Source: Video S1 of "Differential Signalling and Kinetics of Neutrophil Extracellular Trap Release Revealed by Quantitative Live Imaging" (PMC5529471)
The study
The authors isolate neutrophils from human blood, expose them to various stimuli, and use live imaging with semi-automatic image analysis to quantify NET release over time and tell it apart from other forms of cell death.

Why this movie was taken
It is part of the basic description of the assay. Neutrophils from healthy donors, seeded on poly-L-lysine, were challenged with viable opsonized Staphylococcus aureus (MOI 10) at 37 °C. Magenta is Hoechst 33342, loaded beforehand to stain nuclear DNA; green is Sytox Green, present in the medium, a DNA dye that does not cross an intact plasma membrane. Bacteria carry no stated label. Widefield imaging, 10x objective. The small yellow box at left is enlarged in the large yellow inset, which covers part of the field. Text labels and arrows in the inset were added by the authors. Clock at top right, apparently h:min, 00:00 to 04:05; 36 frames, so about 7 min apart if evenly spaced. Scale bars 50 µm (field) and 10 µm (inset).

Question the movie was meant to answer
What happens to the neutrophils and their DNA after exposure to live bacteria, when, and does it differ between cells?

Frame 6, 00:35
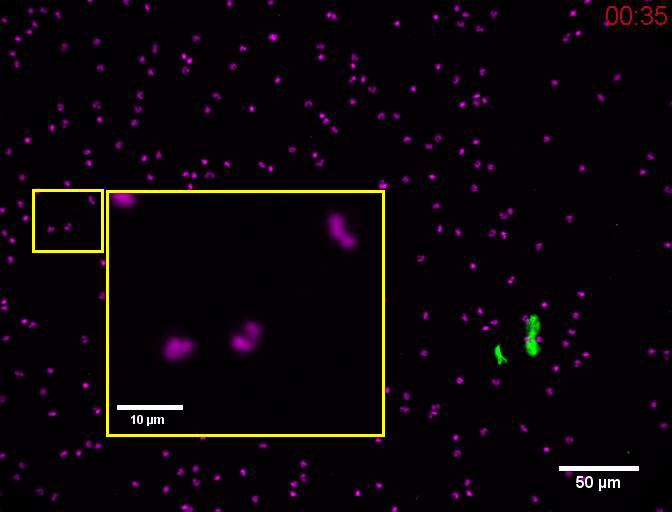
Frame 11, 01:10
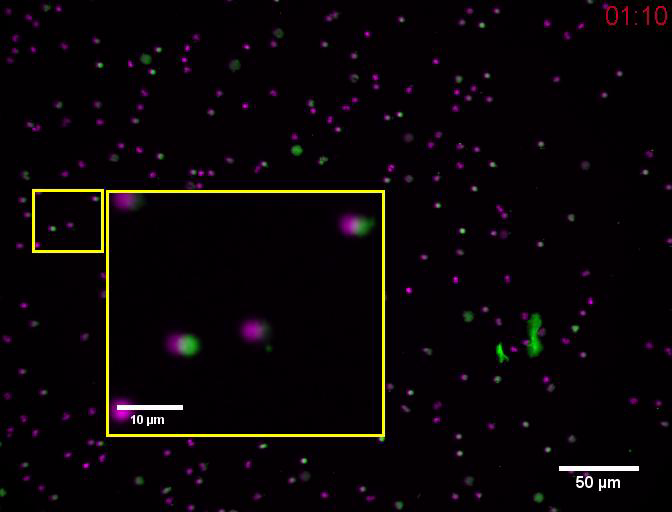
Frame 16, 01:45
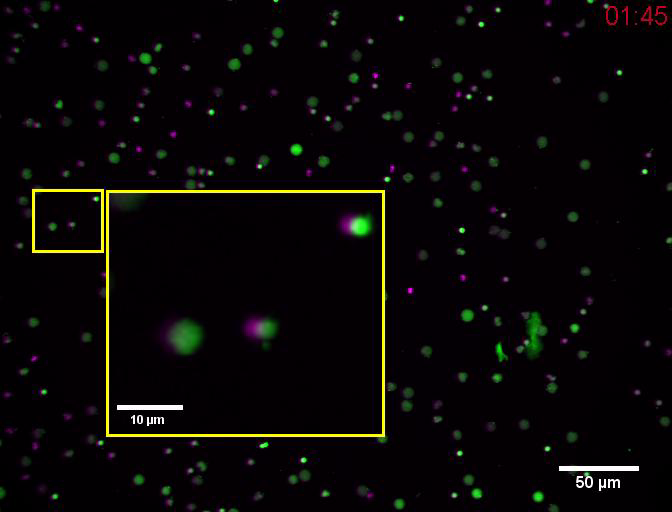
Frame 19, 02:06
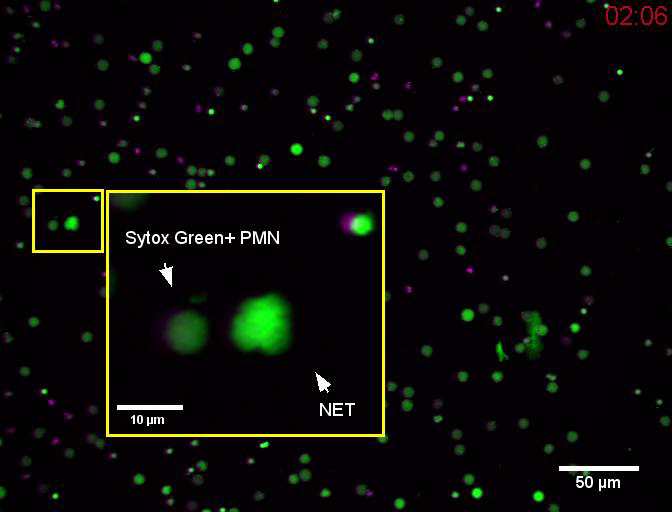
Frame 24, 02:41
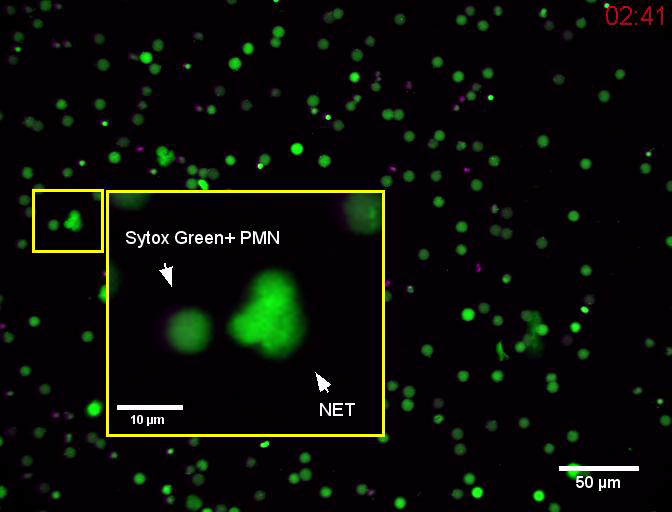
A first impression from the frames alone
Long leaky-but-compact stage that ends in an abrupt nuclear swelling at a different delay in each cell. Seen: the left nucleus admits Sytox at 00:49, stays small and bright until 01:38, then is a wide, dim disc at 01:45. The upper right nucleus does the same from 00:56 to about 02:20. The upper left edge cell spends only about 20 min compact (about 01:10 to 01:31). Known: in PMA-induced NETosis, chromatin usually decondenses before the plasma membrane ruptures. Inference: chromatin here is held by a second barrier that fails in a switch-like way after the plasma membrane is already leaky, perhaps the lamina, the nuclear envelope or chromatin cross-links. The order suggests lytic, toxin-driven death with later decondensation rather than classical NETosis. The variable delay looks like a threshold or a single stochastic failure.

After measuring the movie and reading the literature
Leaky neutrophils keep compact nuclei, then swell
In one film of human neutrophils dying with live staphylococci, 58 of 72 tracked cells let in an outside DNA dye at least 28 minutes before their nucleus swelled, the reverse of the order in most cells filmed with the chemical trigger PMA.

What cannot be settled first: these movies have no envelope, lamin or protease label, so what holds the nucleus is untested. There is one field per condition, and the heat-killed control could not be measured.

Classical PMA-driven NETosis swells the nucleus before the plasma membrane breaks. The first reader saw three neutrophils do the reverse with live S. aureus. That is confirmed. In the enlarged left cell dye enters at 00:49, the nucleus stays small until 01:38, and its area rises about fourfold by 01:59. Across the field, 72 of 75 isolated tracked cells took up dye and swelled, with a median delay of 42 min (0-147); 58 of 72 waited at least 28 min. Hoechst, an independent dye, gives the same swelling times.

The paper's other movies test the order. With toxin alone 137 of 141 cells swell after dye entry; with PMA 88 of 103 swell before it, by the same measure (visible). So the measure detects both orders. Toxin as the cause of the leak is also supported by the paper.

Several points temper the reading. Entry time depends on threshold: the median delay ranges 21-56 min. Swelling usually takes two to four frames, total green rises by a median 1.32-fold across it, and toxin-treated nuclei often dissolve gradually. Swelling times cluster, 43 of 72 within 77-119 min, and correlate weakly between neighbours. A single memoryless failure is disfavoured at nine of nine settings with sensitive thresholds but not reliably at the highest. The one labelled NET cell also passed through the leaky-compact stage, so this stage does not by itself mark a non-NET death.

The source paper shows the population signature: Fig S2 has green particles peaking at 10-20 um2 at 60 min and 30-40 um2 at 240 min. It does not state the per-cell order, the delay or the contrast with PMA. Its 35 um2 lower gate would omit about 55 of 58 compact leaky cells here (approximate), so its 'Sytox Green+' curves may lag true leakage; a direct timing test was inconclusive.

In print, PMC5423591 already describes pores and dye first with ionomycin against swelling first with PMA, and PMC5095114 ties S. aureus toxins to NET-like death. What remains is a counted case of this known inversion. Minute-scale imaging with labelled lamin and a cytosolic marker, with PAD4, calpain and protease inhibitors, would decide the mechanism.

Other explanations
1. Gradual loss of ions and cytosol through growing pores, no nuclear barrier. FOR: faster dye uptake goes weakly with shorter delay (rho -0.29, p 0.012); gradual toxin cases; median green rise 1.32 across swelling. AGAINST: level green across the step in the inset left cell (n=1). About 35%; untested.
2. Timed proteolysis after calcium entry (PAD4/calpain or neutrophil proteases). FOR: lag at most thresholds; ionomycin causes lamin B1 loss (PMC6817590). AGAINST: discs citH3-negative; BAPTA-AM did not significantly reduce NETs with live bacteria (Fig 4A), though discs were not scored there. About 20%; untested.
3. Display, focus or threshold artefact. FOR: green saturation, channel offset 0-2 px, threshold-dependent entry; swelling clusters in clock time. AGAINST: Hoechst gives the same time; PMA reverses with the same measure. Under 5% for the order; about 30% for the delay shape.
4. Slow dye uptake at 4 nM: would shorten, not create, the delay. Under 5%.
5. Apoptotic rounding then necrosis: anti-Fas cells take no dye in 4 h (Fig 2). About 5%.

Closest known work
Nearest opened: PMC5423591, live imaging comparison: ionomycin gives pores and dye-positive cells first, then DNA leakage, while PMA starts with nuclear swelling. The inversion of order is therefore known. Differs: calcium ionophore; no per-cell delay in the passages read.
PMC5095114 (opened): S. aureus and other pore-forming toxins cause DNA extrusion distinct from PMA NETosis, with PAD hyperactivation; the discs here are citH3-negative in the source paper; no such delay in passages read.
PMC6817590 (opened): ionomycin, PAD4 and calpain break down lamins and enlarge nuclei; candidate mechanism only.
Not opened: PMC6138659, PMC10626426, PMC11984736 (search hits); PMC7132277 unavailable.
Left as new: the cell-by-cell order and delay with live S. aureus, against toxin and PMA, and the possible gate consequence.

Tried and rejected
Exponential delay: rejected in 9/9 settings at entry thresholds 30-60, not reliably at 80, so only disfavoured. A 'roughly constant later rate', claimed in the first draft, is dropped: risk sets are small. Full independence of neighbours: dropped, because swelling clock time correlates weakly. 'Same DNA, no new stain' as a field-wide claim: dropped, held only in the inset left cell. Heat-killed control: unusable. Pre-swelling nuclear shrinkage: Hoechst area ratio 0.90, quartiles 0.75-1.06, not established; swell-fold calculation failed. Gate timing: inconclusive.

